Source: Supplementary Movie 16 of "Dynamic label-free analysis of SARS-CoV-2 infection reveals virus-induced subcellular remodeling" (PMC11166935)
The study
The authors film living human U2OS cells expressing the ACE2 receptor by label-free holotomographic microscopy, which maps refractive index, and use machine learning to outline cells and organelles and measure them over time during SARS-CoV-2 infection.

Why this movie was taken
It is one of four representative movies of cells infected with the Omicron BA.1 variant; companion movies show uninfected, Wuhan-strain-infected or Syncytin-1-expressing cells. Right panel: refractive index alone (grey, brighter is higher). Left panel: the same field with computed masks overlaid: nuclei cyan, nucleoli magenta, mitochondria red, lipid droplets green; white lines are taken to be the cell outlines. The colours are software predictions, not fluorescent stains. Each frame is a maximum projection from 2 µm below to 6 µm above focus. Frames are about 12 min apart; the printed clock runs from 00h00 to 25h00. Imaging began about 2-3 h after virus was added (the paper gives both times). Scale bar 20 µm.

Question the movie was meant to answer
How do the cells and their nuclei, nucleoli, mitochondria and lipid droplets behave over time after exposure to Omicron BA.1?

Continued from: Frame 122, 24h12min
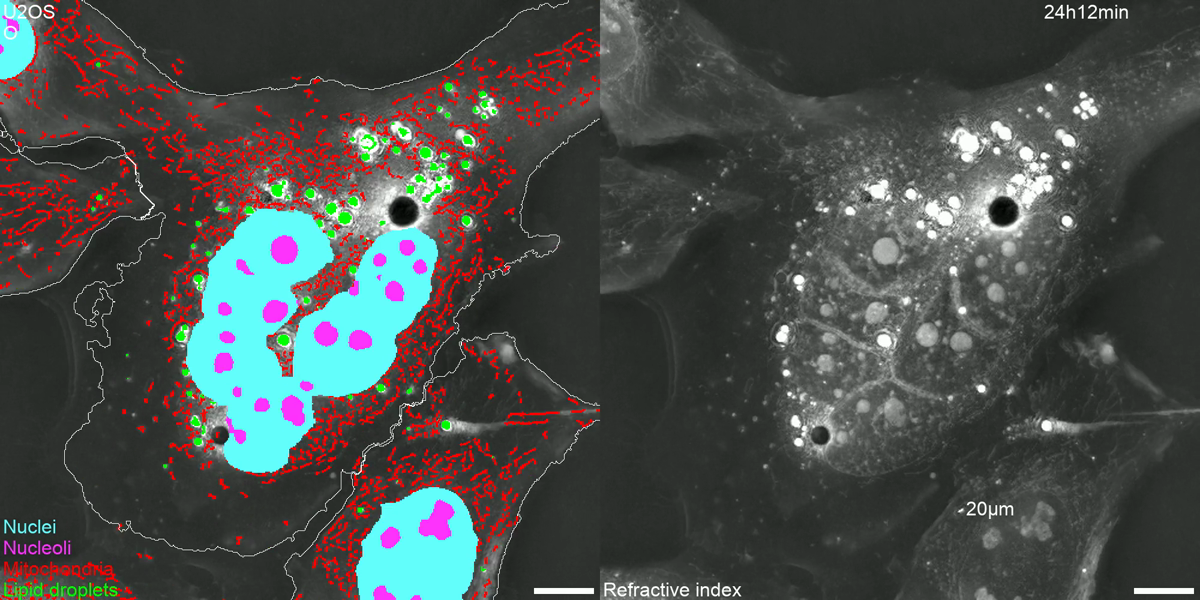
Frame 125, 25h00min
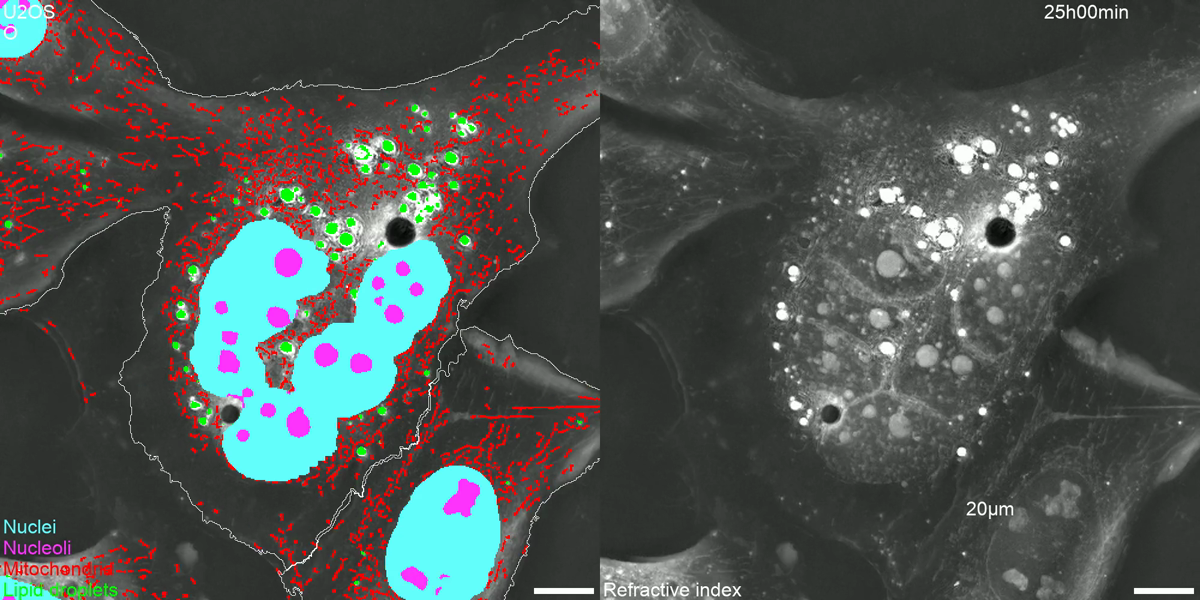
The syncytium ends the recording compact and still mechanically active, its six nuclei held as one cluster. The upper and sixth nuclei move about 7 µm inward with the big vacuole and droplets, while the left-hand nuclei move less and the small vacuole climbs about 8 µm in the opposite direction. Shared microtubules and contraction probably drive this shuffling. The seams between nuclei persist but look less crisp and the central space widens slightly, suggesting looser packing, though focus could contribute. Nucleoli stay compact.

The empty lower-left sheet retracts by up to 20 µm, while the cell below closes its gap with the syncytium as its nucleus shifts about 10 µm. Their border vanishes only at 24h36 and returns by 25h00, which argues against fusion.

The left cell spreads against the syncytium, and by 25h00 no border divides them and mitochondria span the contact. Fusion is possible, but dark clefts remain beside it and the movie ends too soon to exclude overlap.

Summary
Omicron spike, once made and displayed by an infected cell, can bind ACE2 on a neighbour and fuse the two membranes. For about six hours these cells mainly crawl and exchange contacts, each keeping one nucleus. From 6h36 to 8h00 the bottom and lower cells probably fuse. Three nuclei then share one cytoplasm, so another cell probably fused out of view. Two neighbours divide instead (8h00-8h12 and 9h48-10h12), so the field is not wholly arrested. The left and upper cells join around 12h00, and the two syncytia merge by 13h24. A sixth nucleus enters from 14h00. Dynein pulling nuclei along merged microtubule arrays, helped by contraction, would explain their convergence: five form a ring by 18h00, and the sixth packs against it by 20h36. Other neighbours lose and regain drawn borders while keeping their own edges, so contact alone is not enough. Meanwhile the syncytium's lipid droplets become larger and more numerous, its lobed nucleoli become rounder, and two vacuoles lie beside the nuclei. It is still moving and reshaping at 25h00.

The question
The movie answers partly. Cells probably fuse and their nuclei cluster, pressed together but separated by visible envelopes (11h36, 15h48, 25h00). Nucleoli go from several irregular, lobed bodies (0h00, 4h36) to mostly round ones (25h00). In the left and upper nuclei their projected area falls by more than half, though the packed nuclei also shrink in projection. Mitochondria lose many long parallel threads, fill the space between nuclei, then lie mostly around the cluster as short pieces; thickness may hide threads. Droplet area relative to nuclear area rises about fivefold across the field; cells entering the syncytium also bring some. It rises in another Omicron movie too, but stays flat in two uninfected movies and one Syncytin-1 movie, and the study's supplement reports viral NSP3 and dsRNA in cells with large droplets. That favours infection over fusion as the cause, but this movie has no viral marker, so it cannot prove it. Distances follow a printed bar that probably overstates them about twofold.

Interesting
1. At 25h00 syncytial nucleoli are round, while the bordered cell below keeps lobed ones. A Syncytin-1 syncytium also clusters its nuclei yet keeps mostly lobed nucleoli, so fusion alone seems insufficient. Nucleolar shape follows RNA polymerase I activity (PMC8157237), but loss of Ki-67 also rounds nucleoli (PMC13144362). The shape change is fairly certain, the cause uncertain. Test with 5-ethynyluridine labelling and UBF, fibrillarin and Ki-67 staining in infected and Syncytin-1 syncytia.

2. Large droplets gather beside the big vacuole at 25h00, but are scarce in the cell below. The syncytium may be storing fat, since SARS-CoV-2 relies on host DGAT (PMC8548329), or merging and pooling existing droplets. The accumulation is fairly certain, new synthesis is not. Test with labelled oleate, a DGAT inhibitor and total droplet volume per nucleus.

3. Nuclei converge over hours, the left one at about 1 µm per minute by the printed bar around 12h24-13h00, yet the vacuole and droplets sometimes move outward (16h-20h36). Nuclei and other cargo may be carried separately. Moderately sure. Test with live tubulin and centrosome markers, dynein inhibition, and blebbistatin for contraction.

